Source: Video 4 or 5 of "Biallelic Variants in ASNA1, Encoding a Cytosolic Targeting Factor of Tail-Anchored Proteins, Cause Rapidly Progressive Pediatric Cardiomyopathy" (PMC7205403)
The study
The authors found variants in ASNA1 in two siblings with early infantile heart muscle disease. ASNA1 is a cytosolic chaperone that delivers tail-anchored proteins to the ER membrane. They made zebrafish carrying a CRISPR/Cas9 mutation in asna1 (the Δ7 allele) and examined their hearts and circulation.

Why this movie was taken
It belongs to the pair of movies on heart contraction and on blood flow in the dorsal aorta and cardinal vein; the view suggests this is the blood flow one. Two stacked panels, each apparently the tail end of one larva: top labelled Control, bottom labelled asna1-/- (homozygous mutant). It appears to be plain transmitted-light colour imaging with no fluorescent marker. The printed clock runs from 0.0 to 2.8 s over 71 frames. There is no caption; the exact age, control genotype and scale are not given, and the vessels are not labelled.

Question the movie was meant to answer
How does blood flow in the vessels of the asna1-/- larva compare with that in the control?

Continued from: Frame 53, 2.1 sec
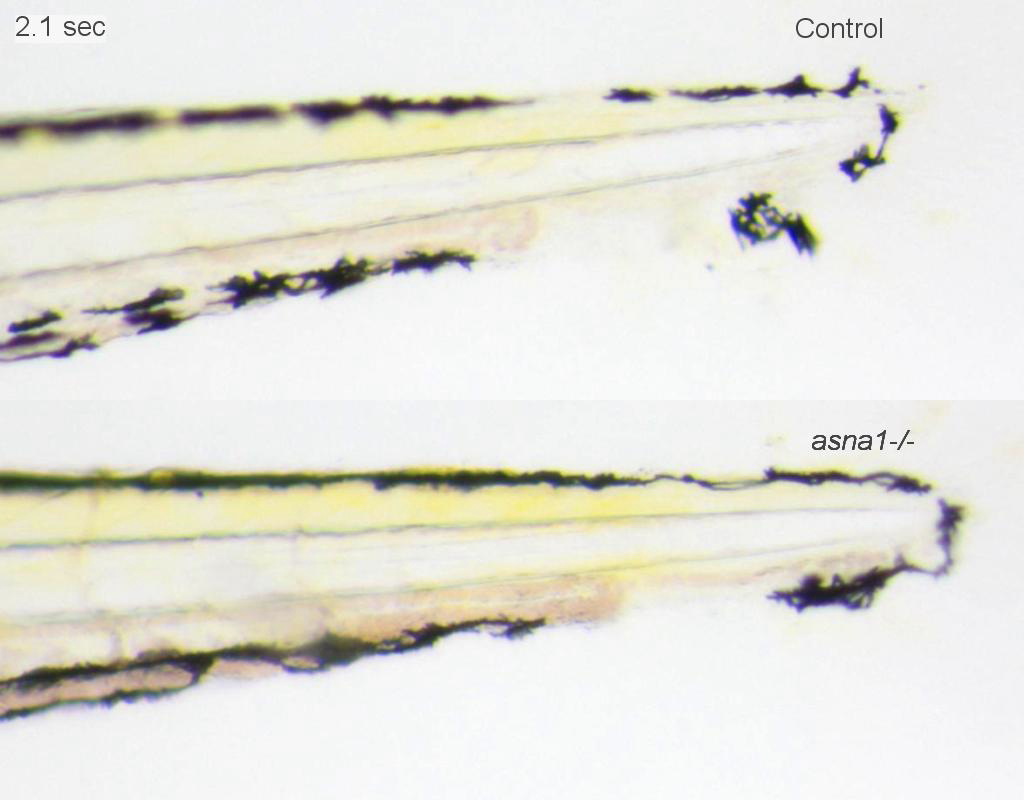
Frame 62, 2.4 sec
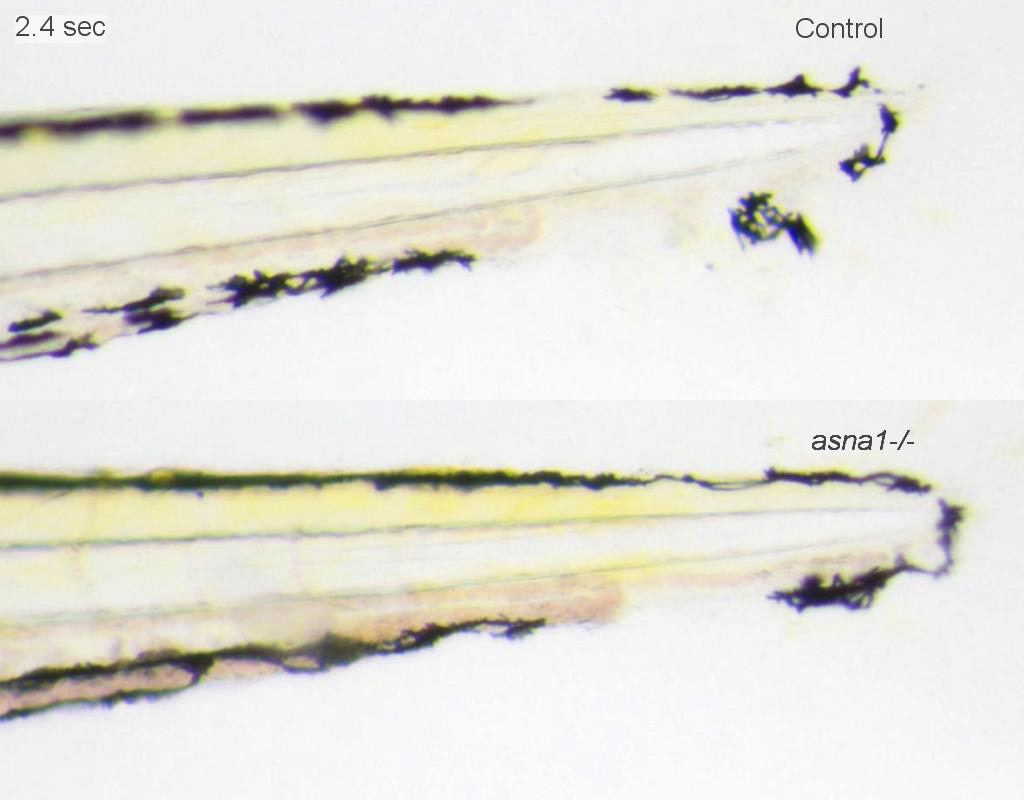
The mutant's slow trunk loop completes a visible handover. The dense clump descending the intersegmental vessel nearest the trunk moves on toward the vein, while a train of cells climbs the arterial neighbour and passes the dorsal edge of the notochord into the muscle. In the control, several separate cells climb one intersegmental vessel in succession, each faster than the mutant's cells. Intersegmental flow is thus present in both genotypes, but denser and slower in the mutant.

Over this roughly 0.36 s the mutant's aortic cells advance about one notochord height and its venous clumps about a third, while the control's aortic cells cover two to three. The mutant's red-cell content stays nearly constant because inflow matches outflow; both are clearly above zero. Its vein runs at only a third to a half of the speed of the aorta above it, whereas the control's two streams are nearly equal. A wider or more branched venous bed in the mutant could explain that.

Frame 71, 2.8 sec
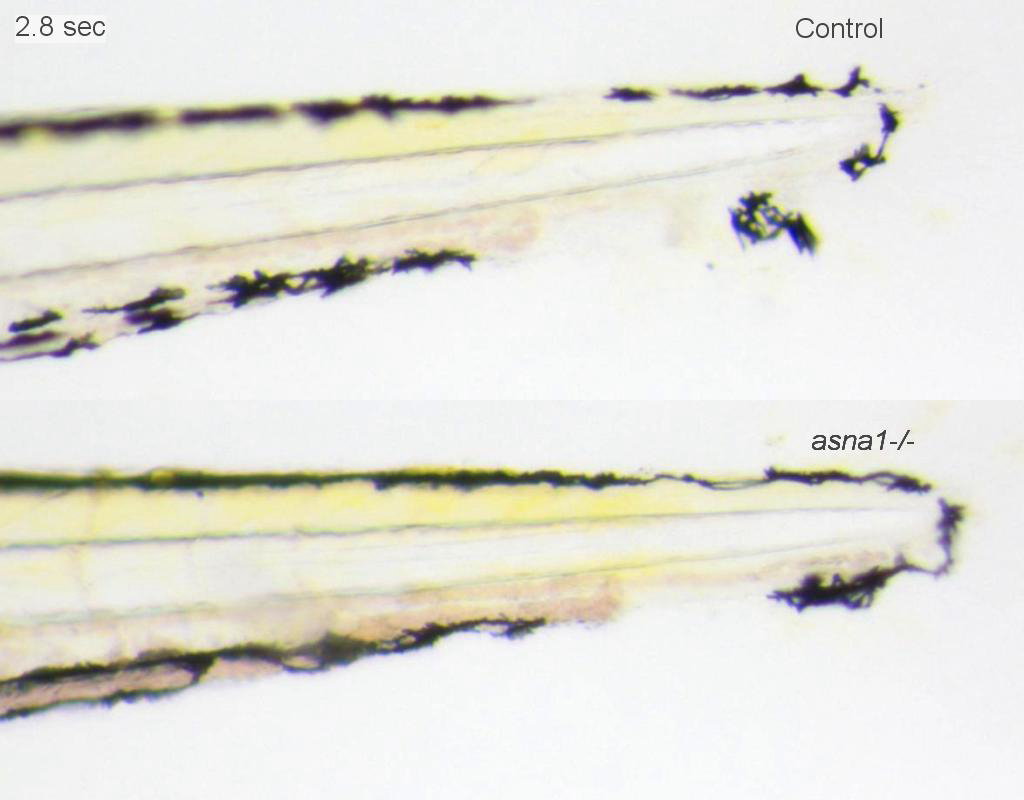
Both circulations keep flowing in the same directions to the end. In the last 0.36 s the mutant's aortic cells again advance about one notochord height, its venous clumps about a third, and its arterial intersegmental vessel keeps receiving cells from below. The control's main streams cover two to three heights.

Over the full 2.8 s, the mutant's aortic blood moves at about one third of the control's speed and its venous blood at about one seventh, with denser red cells in its ventral vessels. If loss of Asna1 weakens the heart muscle, a smaller pressure difference across the circuit would slow the blood and let red cells congest in this distal vein. The movie shows the slow flow and the dense blood, while the weak heart is an inference from them.

The mutant's intact tail does not show that this flow is sufficient: zebrafish embryos can survive several days without circulation (PMC7554775).

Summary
Each tail contains the far turn of the circulation: the heart pushes red cells tailward through the dorsal aorta beneath the notochord, and they round a tight bend and return through the caudal vein toward the cardinal vein. Haemoglobin makes them visible without a label, and single cells, clumps and plasma gaps can be followed in both larvae. From 0.0 to 2.8 s the control's aortic cells run at about 6 to 9 notochord heights per second and its venous cells at 6 to 7.5. The mutant's aortic cells run at 2 to 3, and its venous cells at about 0.9. Direction is normal in both and never reverses in the aorta. Intersegmental vessels carry cells up from the aorta in some segments and down toward the vein in others, in both larvae. One of the mutant's had no trackable cells at first, then began to fill from below at 1.0 s; its cells crossed the notochord by about 2.1 s. Both tails hold still, so the motion belongs to the blood. Two views, printed 1.5 and 2.6 s, are copies of later images placed too early, so the apparent step back in time is not biological.

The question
The movie answers the question for this pair of larvae: blood flow in the mutant is not stopped but much slower. Aortic speed is about one third of the control's and venous speed about one seventh. Red cells move as dense clumps in the mutant and as sparser, fast cells in the control. The difference holds in every interval sampled. Two limits remain. There is one larva per genotype, and the comparison of speeds assumes both were recorded at the same frame rate. The notochords are almost equally tall, so a difference in magnification is unlikely. Arterial speed pulses in both larvae, every 0.18 s in the control and 0.21 s in the mutant by the printed clock, which may run fast. In the companion heart movie both genotypes beat about 2.6 to 2.7 times per second. Distance per surge, which needs no clock, is about 1.1 to 1.5 notochord heights in the control and 0.45 to 0.6 in the mutant. A weak stroke with a near-normal rate fits this better than a slow heart. Volume flow was not measured.

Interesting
First, the mutant's blood is denser: after subtracting background, its haemoglobin tint is about 1.6 times the control's in the aorta and 1.8 times in the vein. Clear background and notochord are similar in both, so lighting is an unlikely cause. Its vein also moves at only a third to a half of the speed of its aorta, while the control's two streams nearly match. A congested, distended vein could produce both, but so could more red cells or more parallel venous channels. Labelling red cells and vessel walls (gata1:DsRed; kdrl:GFP) in many siblings would separate cell number, vessel width and speed.

Second, the mutant's intersegmental vessels stand out because they hold many slow cells. In the control the same vessels carry sparser cells at roughly two to nine times the speed, so they are easy to miss. The late filling of one mutant vessel may mean that driving pressure is barely enough to perfuse side branches, or may be chance. Longer recordings, counting filled vessels per minute, would test it.

Third, the mutant's melanophores form more continuous dorsal and ventral stripes, with extended strands; the control's stripes are broken. Asna1 loss might affect pigment-cell spreading or melanosome dispersion, but age, background adaptation or individual variation could explain it. Confidence in a genotype effect is low. Scoring age-matched, light-adapted siblings, with asna1 mRNA rescue, would test it.

